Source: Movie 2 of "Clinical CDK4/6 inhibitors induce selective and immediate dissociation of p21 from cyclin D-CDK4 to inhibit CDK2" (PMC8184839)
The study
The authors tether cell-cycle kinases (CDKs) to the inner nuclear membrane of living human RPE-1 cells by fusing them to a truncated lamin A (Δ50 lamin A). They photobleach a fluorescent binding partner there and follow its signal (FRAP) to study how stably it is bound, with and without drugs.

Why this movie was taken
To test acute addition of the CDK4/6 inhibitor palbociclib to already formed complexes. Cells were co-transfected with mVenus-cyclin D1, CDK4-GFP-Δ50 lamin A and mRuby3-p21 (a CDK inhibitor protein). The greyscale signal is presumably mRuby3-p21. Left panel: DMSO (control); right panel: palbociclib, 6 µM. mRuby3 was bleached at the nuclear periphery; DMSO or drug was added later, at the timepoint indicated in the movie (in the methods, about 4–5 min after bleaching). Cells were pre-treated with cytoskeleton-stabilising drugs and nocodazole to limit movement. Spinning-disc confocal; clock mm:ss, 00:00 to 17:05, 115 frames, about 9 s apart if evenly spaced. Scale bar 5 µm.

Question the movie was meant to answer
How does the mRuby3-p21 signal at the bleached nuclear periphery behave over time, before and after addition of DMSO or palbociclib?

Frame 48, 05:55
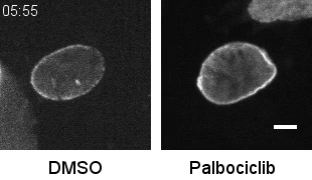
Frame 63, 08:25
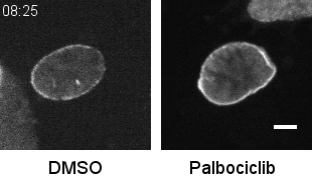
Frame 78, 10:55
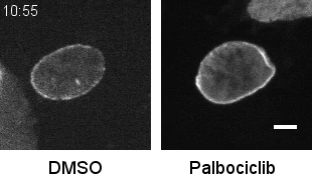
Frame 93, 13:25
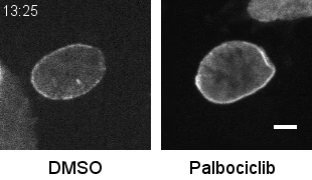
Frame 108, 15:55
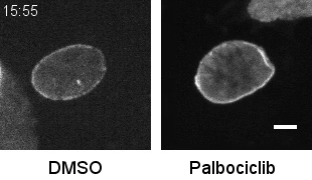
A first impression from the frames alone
P21 exchanges faster, yet the envelope stays occupied. Frames: the unbleached rim dims to about 83% while the gap fills, then the whole rim stays level and clearly above the nucleoplasm to 17:05. The cell's total signal holds, and the loss is close to the roughly 18% of fluorescence removed by the bleach. Inference: dark and fluorescent p21 mix across the envelope with little net release. An order-of-magnitude faster off-rate would lower occupancy unless rebinding also speeds up, bait is in large excess, or p21 moves to a second binding mode such as binding through cyclin only. Drug action may therefore be better described as a change in kinetics than as displacement.

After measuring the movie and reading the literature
Drug speeds p21 turnover; envelope stays mostly occupied
In the one palbociclib-treated cell filmed, p21 on the nuclear envelope begins to swap within about a minute, yet most of its signal stays on the envelope, as ordinary tight binding would allow.

What cannot be tested comes first: one palbociclib cell and one DMSO cell are filmed, the CDK4 bait is not shown, and there is no second bleach. Mechanism is therefore inferred.

What is seen largely matches the first reader. After palbociclib the bleached rim refills with a half-time of 58 s, the unbleached rim dims over a similar time (77 s, loosely determined), and they meet. The nucleus's total signal is conserved (1.006) and a neighbour is flat. Averaging bright and bleached rim by length predicts 0.84-0.89 of the pre-drug bright rim; 0.868 is observed. Moving known fractions of rim signal inward in real frames shows that 10% release would be detected; the early change corresponds to about 4-5%.

Two parts need correction. The rim is not strictly level relative to the interior: rim excess falls to 0.80-0.86 of pre-drug by the end, and the paper's own ratio falls from 0.88 to 0.82 in this cell. The DMSO cell's excess falls as much (0.77-0.80), so this is not shown to be drug-driven; but DMSO is noisy and its interior does not rise, so 10-15% late release is not excluded. The quoted bleach loss depends on baseline (7.5% or 15%) because the cell brightens before the bleach.

The interpretation sees a paradox where none is required. If partners start far above their Kd, a 20-fold weaker interaction can still be mostly occupied, with or without excess bait: 48-99% retained in an illustrative model with assumed values. A cyclin-only mode is neither supported nor excluded. Movie 1, without drug, shows weak-binding p16 exchanging in seconds while its rim ratio stays at 1.48 then 1.45.

The source paper already says that trimers persist in drug and that affinity, not assembly, is reduced; it shows rim p21 after overnight palbociclib. Its acute and overnight palbociclib curves both plateau near 0.9, consistent with little net release but with wide spread; abemaciclib and cyclin D2 plateau lower. It does not plot the unbleached rim.

'Kinetics rather than displacement' must stay with this tethered, overexpressed cell. p21 is lost from CDK4 in the paper's immunoprecipitates, and PMC9709041 reports less p21 on endogenous cyclin D1-CDK4 after abemaciclib. What is left as new is a careful measurement in one cell of something the authors' statements already contain.

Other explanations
1) Same mixing plus a modest drug-induced net release (about 30%). For: rim excess down to 0.80-0.86, core up 3-7% by the end, core not rising in DMSO. Against: DMSO excess falls as much (0.77-0.80) with the same late ratio slope. Size: about 10-15% of in-plane rim excess at most by the end; 30% would give 0.61.
2) Second, cyclin-only binding mode (about 10%). Not excluded, not needed; cyclin D1 stays bound in drug (Supp 3d); p21KID also responds (Supp 3h), not decisive because it contacts both cyclin and CDK.
3) Imaging bleach, focus or drift explains the rim's fast fall (about 4%). For: frame 38 jump, prebleach brightening. Against: neighbour and total flat, DMSO rim down 3% by f60-70 against 13%.
4) Complete displacement, residual rim nonspecific (about 1%). Against: rim/interior still 1.68; p21 shows no rim with GFP-lamin lacking CDK (Supp Fig. 1a, viewed).
Bait in large excess: possible under the best explanation, not required.

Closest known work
Nearest: PMC8184839 (source, opened). Same: faster exchange, trimers persist in drug, lower affinity. New here only: the unbleached-rim and mass-balance measurement in one cell. PMC9709041 (opened, passages): T47D IP-MS, abemaciclib lowers p21 but not p27 on endogenous CDK4-cyclin D1; a fall in association, against near-retention here. PMC8596008 (opened, passages): arrest without p21/p27, redistribution models; no exchange/occupancy measurement. PMC5538335 (opened, returned passage not relevant). PMC11042322 (not opened, abstract opening): occupancy despite transient binding, in transcription-factor hubs. PMC7592119 not available.

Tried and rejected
Frames 1-4 as sole baseline (prebleach brightening). Rim/interior alone as occupancy (interior includes top/bottom envelope; DMSO drifts). Late drop as proven drug release (DMSO falls as much), and equally as proven non-release (DMSO is noisy). Arithmetic injection replaced by image injection. Movie 1 per-frame segmentation replaced by fixed mask. Far-rim ratio fit failed; DMSO far-rim fit unconstrained. General exchange/occupancy searches mostly irrelevant.

